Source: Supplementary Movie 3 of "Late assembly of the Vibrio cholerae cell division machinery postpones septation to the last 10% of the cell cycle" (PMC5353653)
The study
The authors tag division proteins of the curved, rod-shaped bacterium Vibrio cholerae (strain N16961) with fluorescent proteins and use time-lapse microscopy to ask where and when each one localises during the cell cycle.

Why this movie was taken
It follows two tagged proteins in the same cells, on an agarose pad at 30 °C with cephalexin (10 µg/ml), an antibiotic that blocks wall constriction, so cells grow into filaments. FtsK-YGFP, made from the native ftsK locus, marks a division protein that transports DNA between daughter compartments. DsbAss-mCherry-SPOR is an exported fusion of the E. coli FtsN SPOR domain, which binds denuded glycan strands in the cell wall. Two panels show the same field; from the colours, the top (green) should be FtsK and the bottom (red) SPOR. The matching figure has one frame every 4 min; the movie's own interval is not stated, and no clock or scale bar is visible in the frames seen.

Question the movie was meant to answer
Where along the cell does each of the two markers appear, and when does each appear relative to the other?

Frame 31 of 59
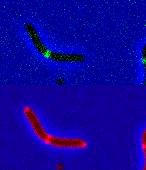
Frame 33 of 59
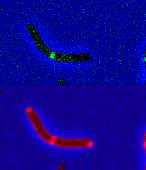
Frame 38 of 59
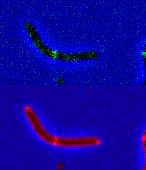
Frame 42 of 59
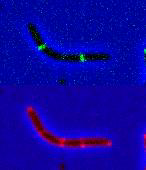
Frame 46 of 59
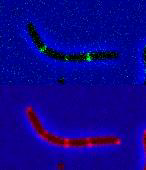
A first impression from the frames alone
FtsK leaves a long-lived midcell site within one or two frames as two sites form, and the switch is staggered. Frames: midcell FtsK had persisted since frame 1. At frame 39 it coexists with a new band in the straighter half. By frame 40 midcell is nearly empty and both halves carry a site. A filament could have added sites while keeping the old one, giving three, but this cell switches. The abruptness and near-simultaneous gain suggest (inference) a cell-wide trigger or competition for a limiting component. The background does not predict abandonment. In E. coli, FtsI inhibition is known to affect later ring formation, so the switch may be partly drug-specific. Only one filament is followed fully.

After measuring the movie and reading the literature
FtsK can desert a blocked division site
In two of three filmed cholera-bacterium filaments that cannot pinch in two, the division protein FtsK left its old mid-cell site within about a quarter of an hour as new sites formed in the two halves; in the third it kept the old site and added new ones.

FtsK is a membrane-anchored DNA pump that joins the division machine late. Cephalexin blocks constriction in these Vibrio cholerae filaments, so each round of chromosome replication adds division sites to one uncut cell. What happens to FtsK at the old site? It left in two of three filaments. Why it left could not be tested: Movies 3 and 4 have no FtsZ or DNA marker, and there is no drug-free filament.

In Movie 3 FtsK sits at mid-cell until frame 39 and afterwards at the two quarter positions. Mid-cell signal falls from 762 (frame 35) to 357 (39), 109 (40) and about zero from 47, while the new sites rise to about 500-650 by frames 41-42. Half-times are 38.9 for loss and 39.4-39.6 for gain. The decline spans about 13 min, so 'one or two frames' fits only the last collapse, and the stagger between halves is at most about one frame. SPOR stays at mid-cell, contrast is steady and body FtsK does not fall, so lost focus is unlikely.

Movie 4 does the same at frames 51-56. One new site fills as the old one empties and the other follows about 21 min later, which speaks against a single cell-wide trigger. Body signal dips by about a quarter there, and focus was not measured. Ten frames earlier mid-cell FtsK dispersed for two frames and came back, once, in this one filament.

Movie 2 is the counterexample: FtsK stays at mid-cell, at roughly half its peak, for 60 min beside two new sites (Fig 3c). Abandonment is therefore not obligatory, and three filaments give no frequency.

The best reading, by inference, is V. cholerae's normal relocation in a cell that cannot split: in untreated cells FtsK stays at the new pole until about 75% of the cycle and then appears at the next site. The long stay at mid-cell, over 114 and about 150 min, is not predicted by this. Competition for a shared part remains open. The filament that kept its site carried extra FtsZ, but that is one cell, and summed FtsK grows rather than staying fixed.

The paper discusses arrivals. Figures 5c and 5d show quarter-site FtsK with none at mid-cell, without comment. Supplementary Fig 2b, with more cephalexin snapshots, was not opened. The nearest other paper opened reports that cephalexin does not stop V. cholerae FtsK recruitment. Ten title-and-abstract searches found no report of later departure.

Verdict: real in two of three filaments, displayed but undiscussed in the source, probably a filament form of known relocation.

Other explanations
1. Lost focus or display artefact (0.05). Against: steady contrast, SPOR in view and body total not falling in Movie 3; both new sites persist and the loss is permanent in Movies 3 and 4. For: clipped display; Movie 4 total dips by about a quarter and its focus was not measured.
2. Competition for FtsZ or a shared divisome part (0.3, may coexist). For: in Movie 4 one lost site (about 900) is replaced by one of about 940 before the second fills; the filament that kept its site (1 of 1) carries extra arabinose-driven FtsZ-RFPT; mid FtsZ there drops from about 1100 to 560-680 at f26-28. Against: that FtsZ value rebounds to 1087 at f29 and is saturated and noisy; summed FtsK nearly doubles in Movie 3 and later in Movie 4; FtsZ not imaged in either.
3. Single cell-wide trigger (0.1). For: near-simultaneous gain in Movie 3 (1 of 2 switching cells). Against: 21 min stagger in Movie 4; no loss in Movie 2.
4. Cephalexin-driven decay of the stalled divisome (0.3 as contributor). For: long stay without constriction. Against: loss is timed with the new sites in 2 of 2 switching cells; Movie 2 has the same drug dose and no loss. No drug-free filament to compare.
5. Nucleoid occlusion from re-replicated chromosomes: cannot be tested, no DNA marker.
6. The same molecules moving to the new sites: cannot be tested without photoconversion. No travelling band is seen.

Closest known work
Nearest: PMC5353653 (source, opened). Same filaments; Fig 5c,d display the outcome, and the text gives the new-pole-to-mid-cell FtsK move in untreated cells. Left as new: the measured departure from an uncut site in 2 of 3 filaments, its timing, and the exception.

PMC4177673 (opened by keyword): V. cholerae FtsK-YFP assembles at mid-cell, stays at the new pole after division, and is still recruited under cephalexin. Same protein and drug; differs: snapshot of arrival, no later loss.

PMC5391129 (opened by keyword): E. coli; says cephalexin blocks FtsI 'without disassembling the cell division apparatus' and allows new replication. Differs: other species, follows ori/ter and not FtsK, so it neither contradicts nor covers these filaments.

PMC9426451 (opened by keyword): E. coli FtsN arrival and decoupling from FtsZ; cites Söderström 2016 on divisome disassembly, not opened.

PMC5108771 (abstract only): B. subtilis Z-rings come apart on prolonged depletion of late proteins.

Pogliano 1997 (E. coli, FtsI loss delays later rings) is a recalled lead; a check did not find it, so it is not used as evidence.

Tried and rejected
Automatic outlines of Movie 2, and of Movie 4 around frames 69-75, broke in the first pass. Movie 2 was redone on combined panels and Movie 4 with a looser threshold. A check's Movie 4 numbers use the first outlines, frames 42-66 only, before the breaks.

Loss clearly preceding gain was tested and not adopted: half-times favour loss by 0.5-0.9 frame, but bootstrap intervals overlap in both cells and Movie 4's fit includes the f43-44 dip.

Fixed-pool redistribution was tested by summing sites and not adopted: the sum roughly doubles in Movie 3 and also grows late in Movie 4.

The right-edge neighbour in the main movie shows green that rises and falls but is cropped and moves, so it was not counted.

Ten literature searches, limited to titles and abstracts, found no direct report of FtsK leaving an uncut site.

